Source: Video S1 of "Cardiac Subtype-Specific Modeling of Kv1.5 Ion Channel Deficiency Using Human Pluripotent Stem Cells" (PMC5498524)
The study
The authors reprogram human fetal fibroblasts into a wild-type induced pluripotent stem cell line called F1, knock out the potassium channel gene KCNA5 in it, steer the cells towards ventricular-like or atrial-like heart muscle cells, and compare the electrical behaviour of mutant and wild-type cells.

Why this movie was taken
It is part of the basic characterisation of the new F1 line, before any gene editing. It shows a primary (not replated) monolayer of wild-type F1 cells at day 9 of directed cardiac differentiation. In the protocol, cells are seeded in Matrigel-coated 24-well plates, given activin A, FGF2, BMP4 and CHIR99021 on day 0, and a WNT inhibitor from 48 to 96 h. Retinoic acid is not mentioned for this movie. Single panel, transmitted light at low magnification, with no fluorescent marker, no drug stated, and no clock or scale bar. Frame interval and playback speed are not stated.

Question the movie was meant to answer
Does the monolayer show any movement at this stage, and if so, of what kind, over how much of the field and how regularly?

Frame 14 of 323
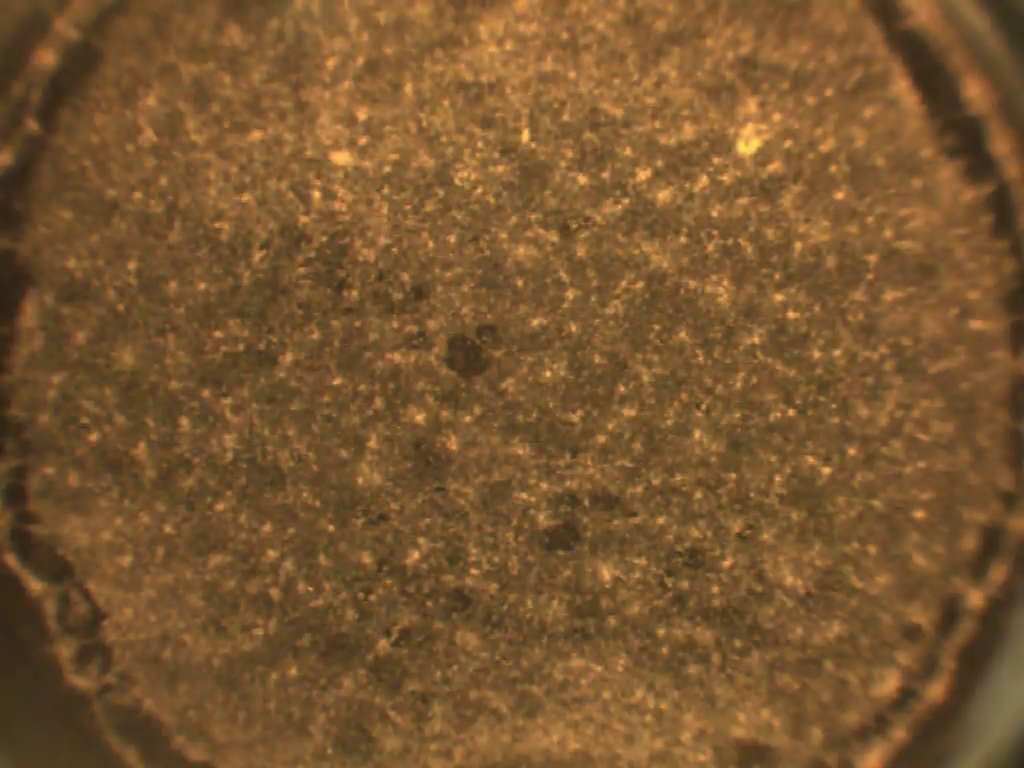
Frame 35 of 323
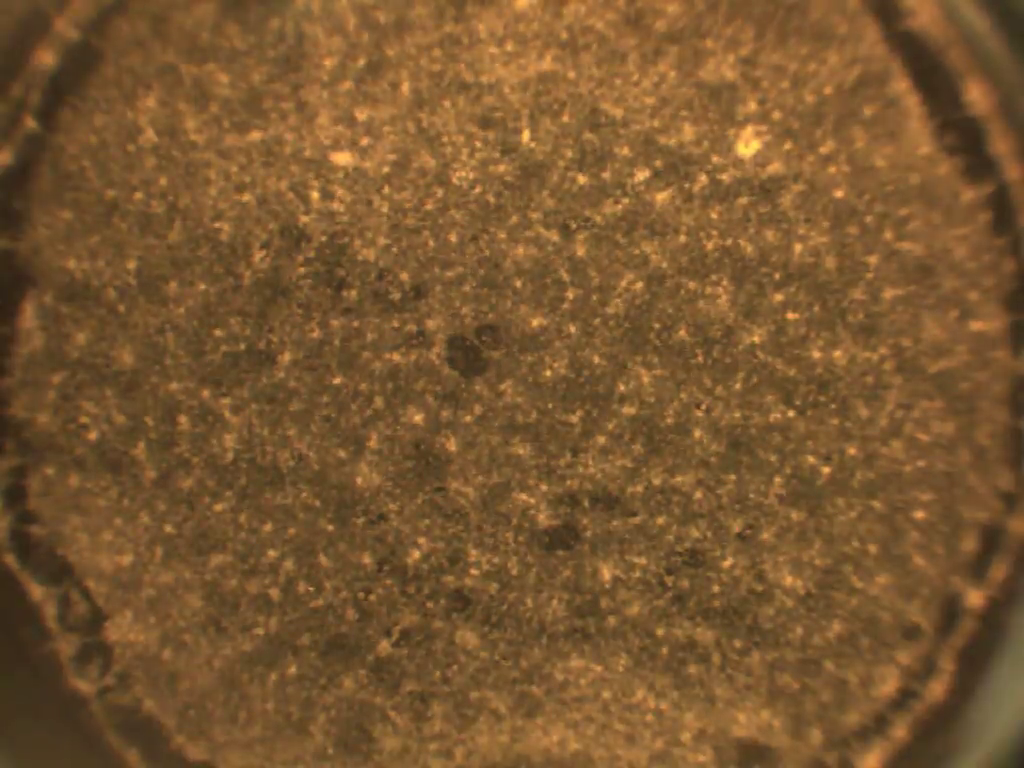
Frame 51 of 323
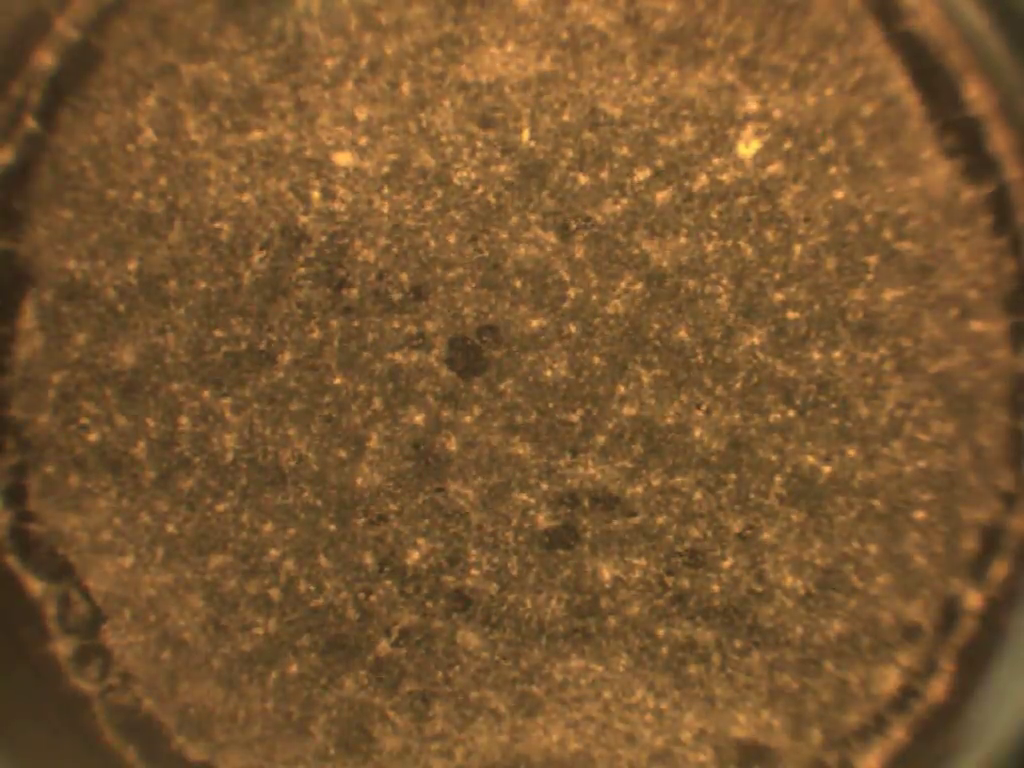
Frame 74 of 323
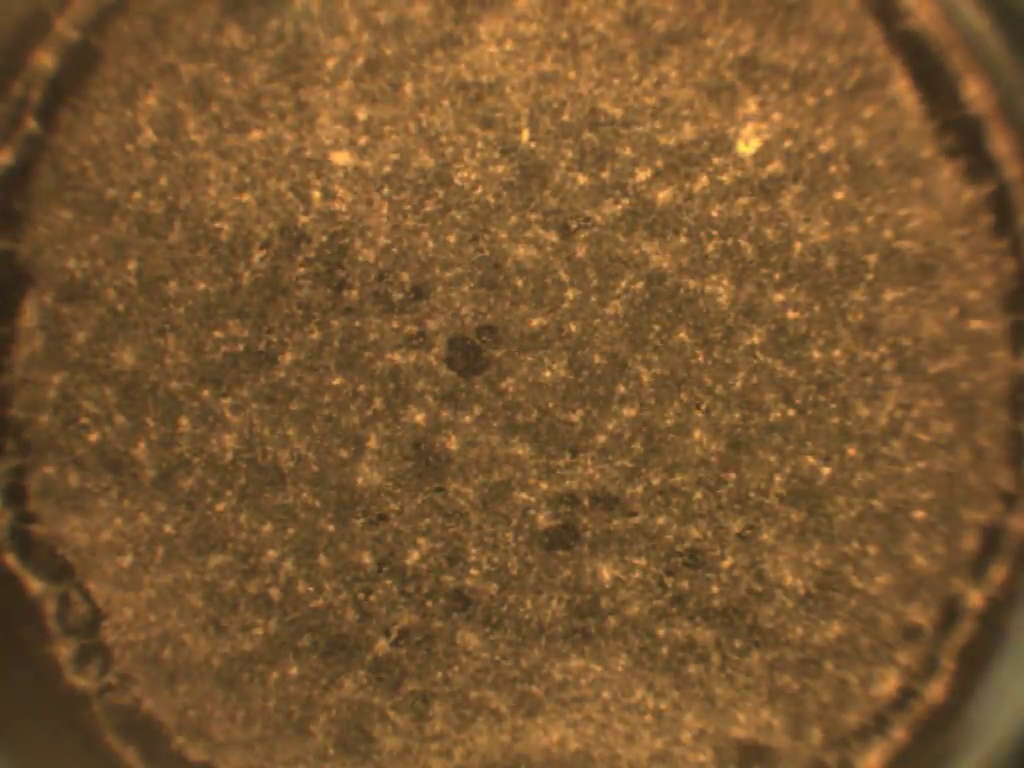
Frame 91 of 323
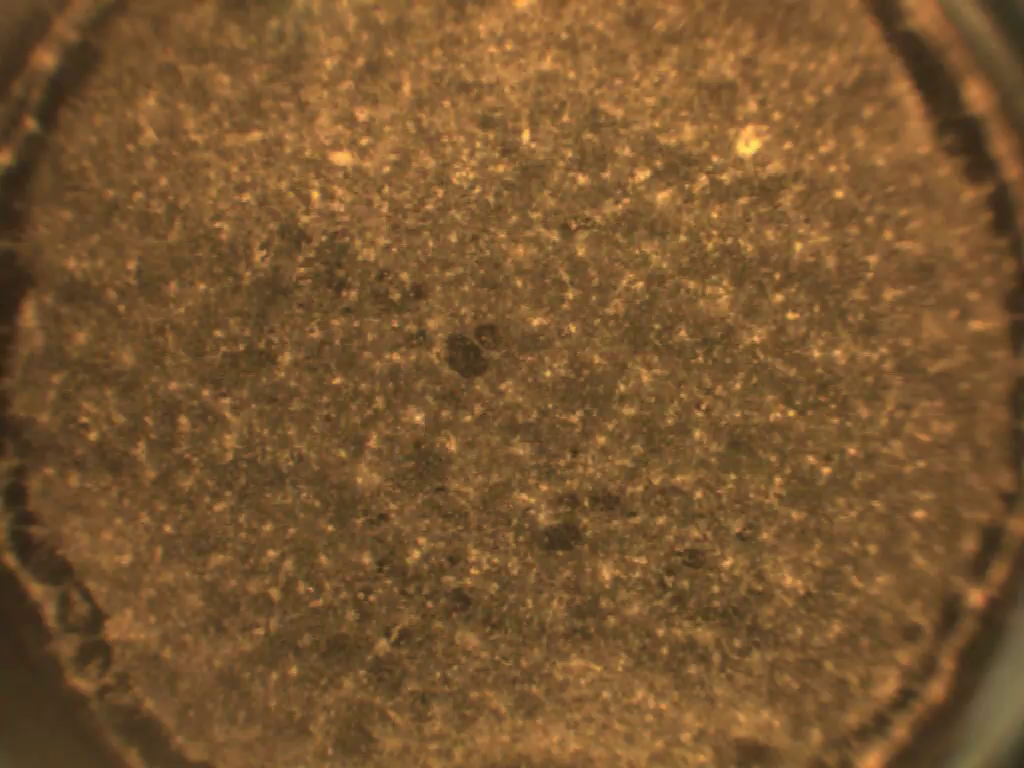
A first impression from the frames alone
Stationary free wave ends suggest spontaneous pinned rotors in an unpaced, unedited day-9 sheet. Seen in the frame-by-frame notes: some fronts end freely, activity turns about a few small points once per cycle, and these points keep their places for about five cycles. Established: a broken front in excitable tissue can curl round its end and sustain itself, and heterogeneity can pin it. Inference: the points do not sit on the obvious dark bodies, so a patch of poorly coupled or non-muscle cells too small to see may hold them. If so, the rhythm of this wild-type line at this stage is a re-entry rate rather than a pacemaker rate, which matters as a baseline for later channel comparisons. Reversed optical contrast between neighbouring patches could mimic a wave end.

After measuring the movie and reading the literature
Slow ripples cross young heart-cell sheet; rotor unproven
In one video, over about five cycles, closely spaced ripples of movement spread mostly outward from the upper right of a day-9 sheet of human stem-cell-derived heart cells, but the video cannot show whether a rotating wave or a pacemaker spot sends them out, and the proposed pivot points are not distinguishable from measurement noise.

The pinned-rotor claim is not established. Tests of its key prediction, a full phase turn around fixed points, failed at the named site and were inconclusive elsewhere; mapping, pacing or staining cannot be done on this recording, and it is one movie of one well.

What is seen is regular, wave-like movement. The file holds only about 60 distinct images and displacement is under a pixel rms. Turned into local strain, the motion repeats every 62 file frames. Many concentric arcs coexist. In 31 of 35 overlapping windows the dominant wave moves away from a zone beside the bright clump, and in 30 of 35 the wavelength is 71-90 pixels; phase gradients give somewhat longer values. Shifting the image gradient removes most of the order. Some measurements are weaker: the short wave dominates only two of four displacement component/window pairs, disappears at the widest smoothing, and one control window was strongly directional too.

Between the clump and the dark pair, loops show no stable net turn. Isolated singularities are scattered across the field, but the scrambled control has about twice as many. Most apparent free ends can therefore be noise.

At the actual centre a rotor remains possible. Loops average about -1.4 turns, repeatably within the movie. But the values spread over several integers, a second flow method weakens or removes the turn, 13% of 54 control blocks match it, and whole-field fits with and without turns score alike and have little power. Equally, a point source is not seen: near the centre only 57% of pixels show outward phase.

I favour a pacemaker zone (~55%) over a rotor (~25%); both are inference. At an assumed 30 frames per second the period is about 2.1 s, near the ~1.9 s ventricular interval plotted by the authors. If the rim is a 24-well well, speed is only ~0.6 mm/s, which is puzzling for ordinary action-potential spread. Scale, playback speed and aliasing are all unchecked.

The inspected text, Fig. S1, Fig. 3 and supplement text report no waves for this movie. The other two movies, replated atrial-type cells, cannot test it. The nearest paper opened, on HL1-6 cultures, already shows spontaneous small-scale re-entry in slow sheets with resolved cores; rat monolayers show spontaneous re-entry and early human sheets have been mapped. What remains is one uncalibrated example of closely spaced fronts in a never-replated day-9 human sheet.

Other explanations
1. Rotor, or several same-sign rotors, at the upper-right core (~25%). For: mean winding about -1.4, repeatable within the movie; planted turns of 0, +/-1, +/-2 are recovered exactly, though under mild noise. Against: not one integer; method-dependent; 13% of 54 control blocks match; whole-field models score alike for every turn number from -2 to +2 (0.57-0.61; no turn 0.605), with -3 nominally highest at 0.63. With heavier synthetic noise, true and wrong turn numbers differed by only 0.01-0.05 in that fit, so it has little power.
2. Pivots between clump and dark pair, as written (<10%). Against: no stable net winding.
3. Noise or contrast reversal producing isolated wave ends: likely (~80%) for most of them, independent of the source question; the control has twice as many. It does not explain the coherent arcs.
4. Movement pattern an artefact of sampling, filtering or liquid ripples (~10%). Against: wavelength holds for smoothing s=3-8, arcs appear in frame-difference energy. For: the exceptions; temporal aliasing by the slow camera cannot be excluded.

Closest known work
Nearest opened: PMC6004038 (passages): HL1-6 mouse atrial-line cultures re-enter spontaneously on a microscopic scale because conduction is slow (~41 mm/s); cores are lines or groups of cells. Same: spontaneous activity in a slow sheet, small cores proposed. Differs: calcium mapping, cell line, much faster than the speed inferred here, cores resolved.
PMC4452796 (opened, passages): spontaneous re-entry in neonatal rat monolayers by calcium mapping; video rates >3 Hz taken as re-entry. Differs: species, fast rate, resolved core.
PMC7210299 (opened, passages): activation maps of hiPSC cardiomyocytes transferred on day 7 and mapped from day 10; re-entry possible in heterogeneous layers. Same: early human sheets. Differs: dye mapping, replated.
Abstracts only: PMC7070090 and PMC10850789, travelling or re-entrant waves in hiPSC rings/closed loops; PMC5715012, drug-induced spiral re-entry in hiPSC tissue sheets with contractile movement; PMC7511828, motion vectors in hiPSC sheets.
Left as new: one label-free example of closely spaced fronts in a never-replated day-9 human sheet; its speed is uncalibrated and its source unresolved.

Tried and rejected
Tests the rotor claim needs: (a) full phase turn on closed loops of several sizes - run, failed at the named site and inconclusive at the core; (b) fronts not restarting from a point - run as space-time plots, mixed within ~200 px; (c) voltage/calcium mapping, pacing, staining - cannot be run; (d) a second comparable movie - none exists.
Also tried: motion-energy maps, arcs visible but noisy; spiral-versus-target annulus scores, turn number trades off with centre position and in an inner ring (4-28 bins) -3 scored highest; ellipse models from few starts seemed to prefer -1 to -3 turns, a wider search largely removed this. A combined null run gave no output and was repeated in parts.

